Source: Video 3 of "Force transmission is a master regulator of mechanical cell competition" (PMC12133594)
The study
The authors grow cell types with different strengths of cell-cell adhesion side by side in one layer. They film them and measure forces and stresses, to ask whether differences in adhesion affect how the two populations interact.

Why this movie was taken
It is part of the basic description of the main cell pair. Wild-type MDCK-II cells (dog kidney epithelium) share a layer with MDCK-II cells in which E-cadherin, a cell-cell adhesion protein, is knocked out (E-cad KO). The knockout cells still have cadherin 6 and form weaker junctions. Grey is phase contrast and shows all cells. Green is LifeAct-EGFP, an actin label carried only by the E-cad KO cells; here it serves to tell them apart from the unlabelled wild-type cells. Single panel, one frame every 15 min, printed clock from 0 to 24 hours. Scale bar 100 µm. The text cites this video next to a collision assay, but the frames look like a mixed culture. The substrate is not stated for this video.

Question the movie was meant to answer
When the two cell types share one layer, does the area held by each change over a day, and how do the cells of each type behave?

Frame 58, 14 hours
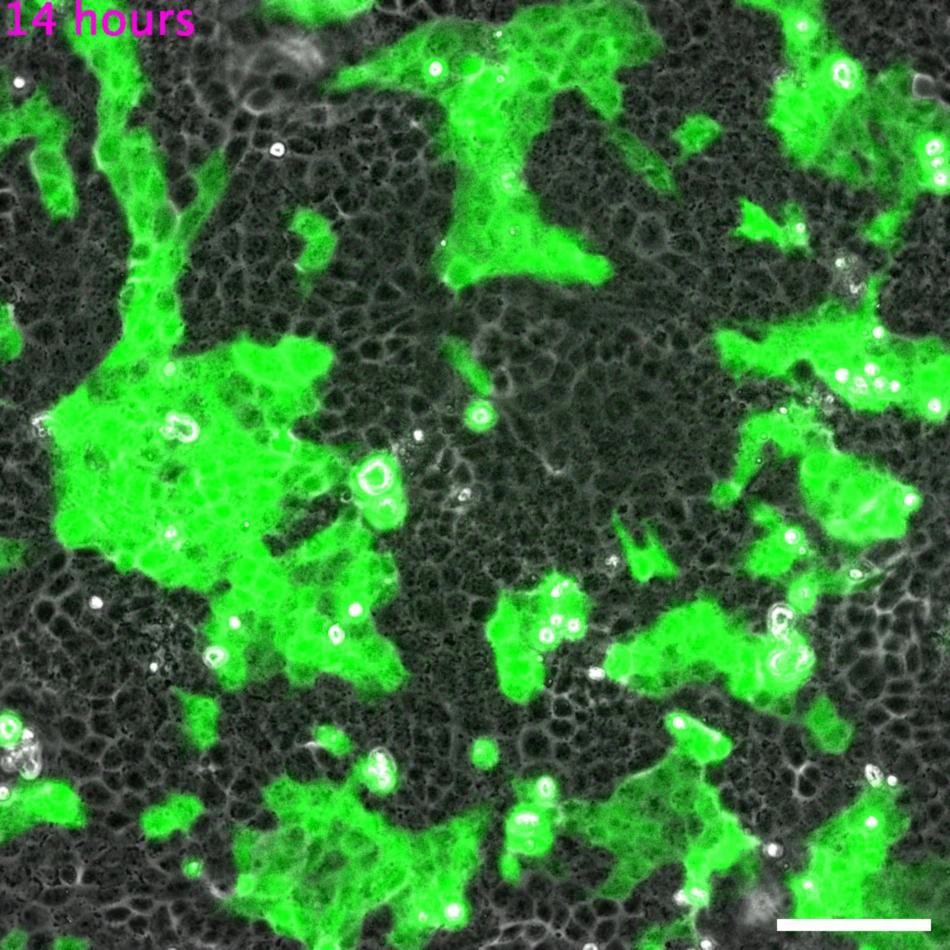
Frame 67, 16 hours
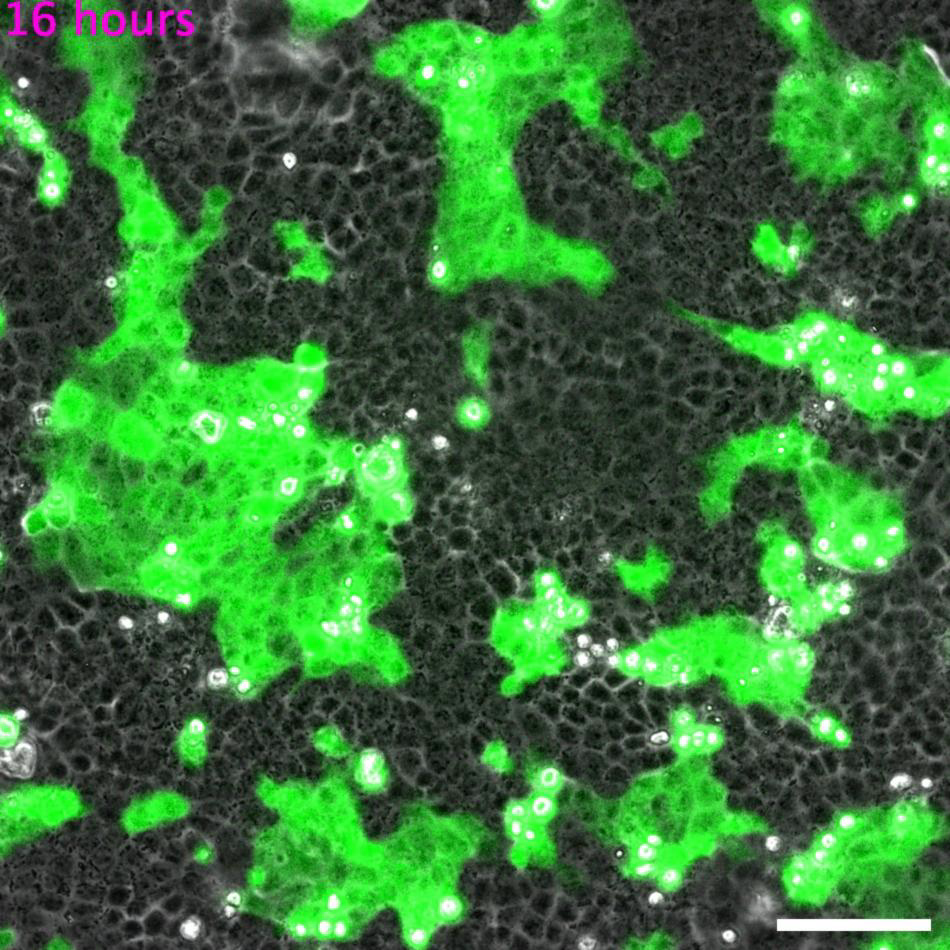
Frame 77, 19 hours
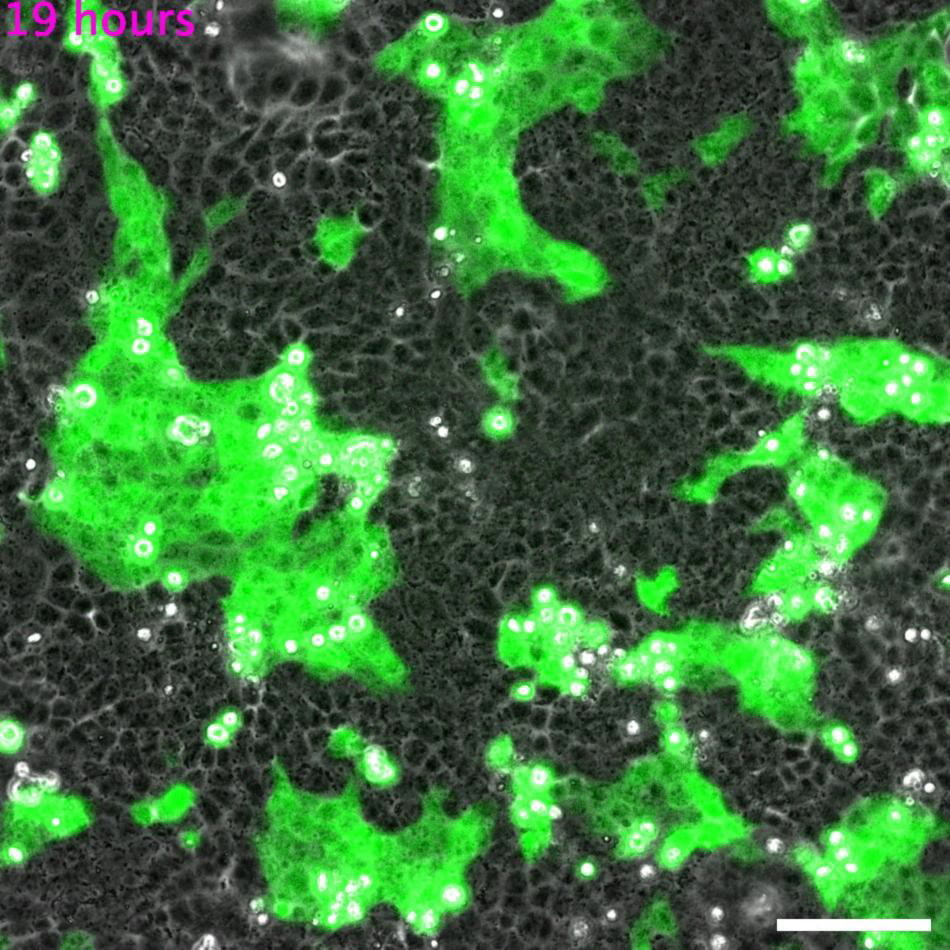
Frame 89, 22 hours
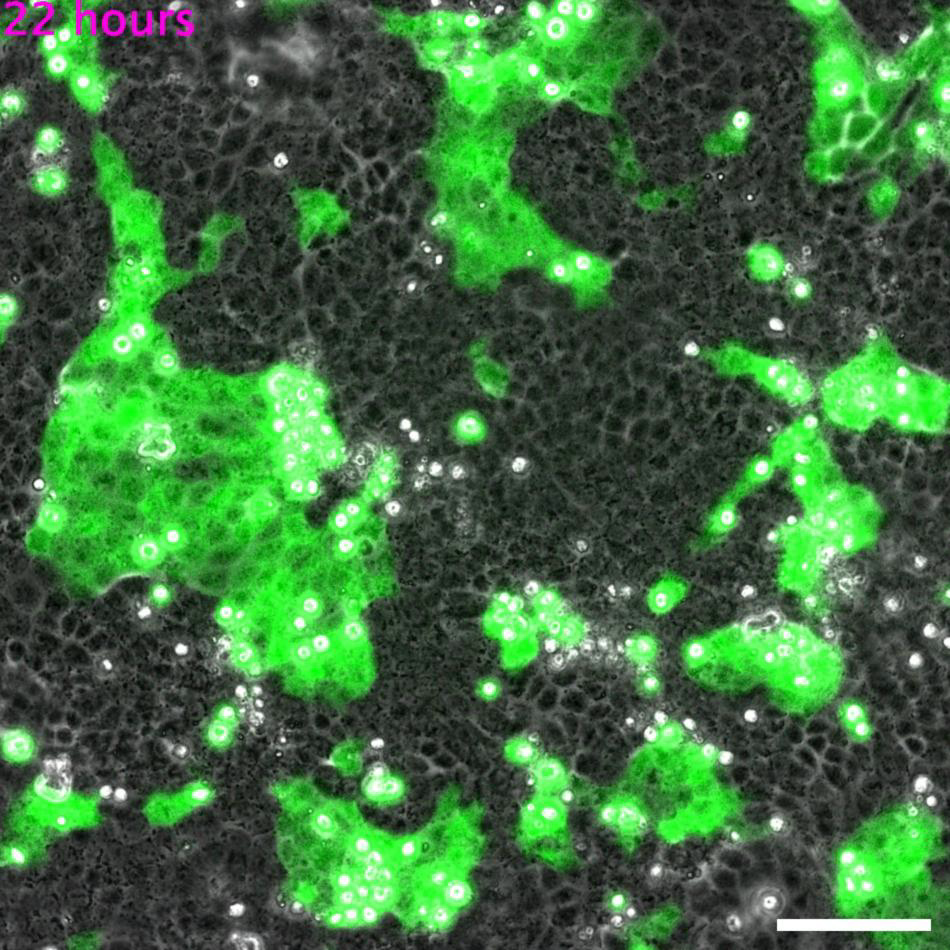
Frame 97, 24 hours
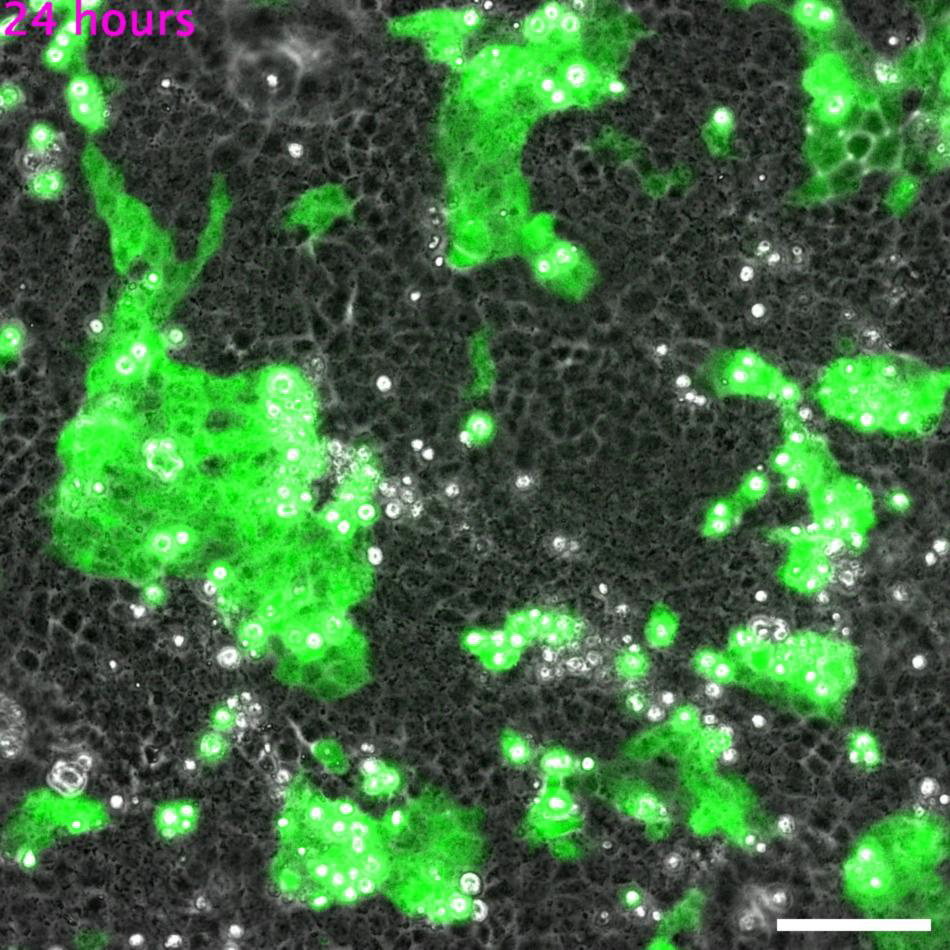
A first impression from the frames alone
Knockout loss looks locally contagious, building in patches and rows while nearby KO boundary stays almost clear. The frames show bodies on the large island's arm starting as a few in a short row (frames 64-67) and filling in next to one another until the arm is packed by frames 77-80. Much of the island's left boundary, which also touches wild-type cells, carries few bodies, and the upper T/L-shaped island has few until late. A short row also forms near the base of the lower lobe in frames 80-86. Contact with wild-type cells alone therefore does not explain where loss occurs. Inference: one loss may raise the risk for neighbours by redistributing load through weak junctions or by death signals, or local tissue geometry or wild-type density may set hot spots. Sticky older bodies collecting newer ones is a rival explanation.

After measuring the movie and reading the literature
Losing cells drop out in local patches
In one movie, weakly adhering knockout cells left the layer in patches one to two cells across rather than evenly along their border, but the timing does not show that one loss triggers the next.

What could not be tested comes first. Contagion needs either single-cell ablation or a stress map of this field, and neither exists; repetition was tested in two other movies and was clear in 0 of 2.

What is seen: in this mixed layer, knockout cells hold their ground for about 12 hours, then leave the sheet as round bright bodies, in patches. On the large island's upper-right arm there is one body at frame 61, about five at frames 63-65, and a packed arm by 78-80; bodies form where flat cells stood moments before. Of 37 losses counted around this island, 2 fell on the left-facing 233 um, where an even spread would give about 8.5, and 12 at the lower-lobe base. It is one island, and part of its right side was also sparse.

To ask whether this is more than preference for the border, 253 new bodies were compared with knockout positions matched for time and border distance. Pairs up to 25 um apart, one or two cells, are over-represented 1.4-1.6 times (350 pairs); a weak excess of up to 1.14 continues farther out. Contact with wild-type cells alone therefore does not set where loss occurs in this movie.

Contagion predicts that close losses are also close in time. With times shuffled, 147 pairs within 25 um and 2 h stand against about 119 expected (1.24 times). Simulated non-contagious births already give 1.09 +/- 0.09, and 15% contagion gives 1.33. With unfiltered births the first-hour excess is not significant, and 4 of 16 sampled close pairs were on large blebs. Of 170 births, 54% had no recent close neighbour; nearby losses before and after are equally associated, which cannot separate a trigger from a shared cause. The arm shows no ordered front, and several tip cells round up together.

A shared, short-lived local disturbance is my preferred account, but it is inferred. The paper shows stress fluctuation highest at the interface and rising before knockout extrusions within a 60 um window (Fig. 4a,h).

The paper pictures rows and groups of extrusions (Fig. 2d, Supp. Fig. 6) but, in what I read, measures only distance from the interface. Several figures remain unopened. The nearest known result is clustered cell loss, in lines and groups, in fly larval epidermis (PMC11472926). What is left as new is a modest measured clustering in one competition movie; contagion is not shown.

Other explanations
1. Contagion: about 12%. For: 46% of 170 births had another birth within 9-25 um in the previous 2 h, against 25% of matched places (odds ratio 1.8, CI 1.5-2.1); births 2-8 h earlier give 1.36 (CI 0.9-2.0). Against: 54% of births had no such recent neighbour; births in the NEXT 2 h give the same odds ratio (1.76), and that symmetry is largely built into pair statistics, so neither shows cause; the Knox excess lies below the 15% contagion control; the arm shows no ordered front. The deciding test, ablating or triggering loss of one KO cell, was not done.
2. Counting artefact (blebs counted twice, KO outline changing) as the whole space-time excess: about 20%. For: 4 of 16 sampled close pairs in the strict set are on large blebs; the null is inflated by 9%; unfiltered births are not significant. Against: compact bodies still give x1.24; the other 12 sampled pairs look like separate bodies.
3. Fixed or slow hot spots (curvature, WT density, regional state): about 10%. For: weak excess out to 100-150 um and at 9-15 um over 2-4 h. Against: births 2-8 h earlier predict weakly. The paper argues against curvature by example images (Supp. Fig. 6) and against WT density from a mean profile. Neither was measured locally here.
4. Sticky debris gathering bodies: about 3%. Arm cells are seen rounding up in place.

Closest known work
Nearest: PMC11472926 (opened). Drosophila larval epidermal cells switch from isolated to clustered apoptosis, in lines and groups of 3 or more, near-simultaneous and above a random simulation, when neighbour-protecting ERK pulses fail. Same: patches and rows, short interval, above chance. Differs: developmental apoptosis in vivo, no competition between cell types. Left as new: a measured excess of close pairs among E-cad KO losers in one MDCK competition movie.
PMC12133594 (source, opened): same system; interface loss and pre-extrusion stress fluctuation; no event-to-event clustering in what I read.
PMC10108703 (opened): in EGFR-mutant fly embryos, sporadic apical extrusion starts a spreading cascade; whole-tissue collapse, not competition.
PMC8137148 (opened): MDCK/Scribble competition modelled from density or contact; passages found do not treat events as triggering one another.
PMC3779319 (abstract only): dying cells induce distant death through Eiger/TNF.

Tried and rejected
Strict de-duplication (193 births): border-matched excess only within 2 h (x1.8-2.2; x0.67 for 9-15 um at 1-2 h) and about x0.7-1.2 later, because it removes crowded patches. Unfiltered 429 births: first-hour space-time excess not significant. The compact set was chosen after seeing these, so its p values are not independent of that choice. Local green brightness: no effect. Future-neighbour control: not diagnostic. Plain Knox p values not taken at face value, since 28% of no-contagion simulations passed p<0.05. WT density, curvature and stress not measured. A check returned nothing and was redone as a check.

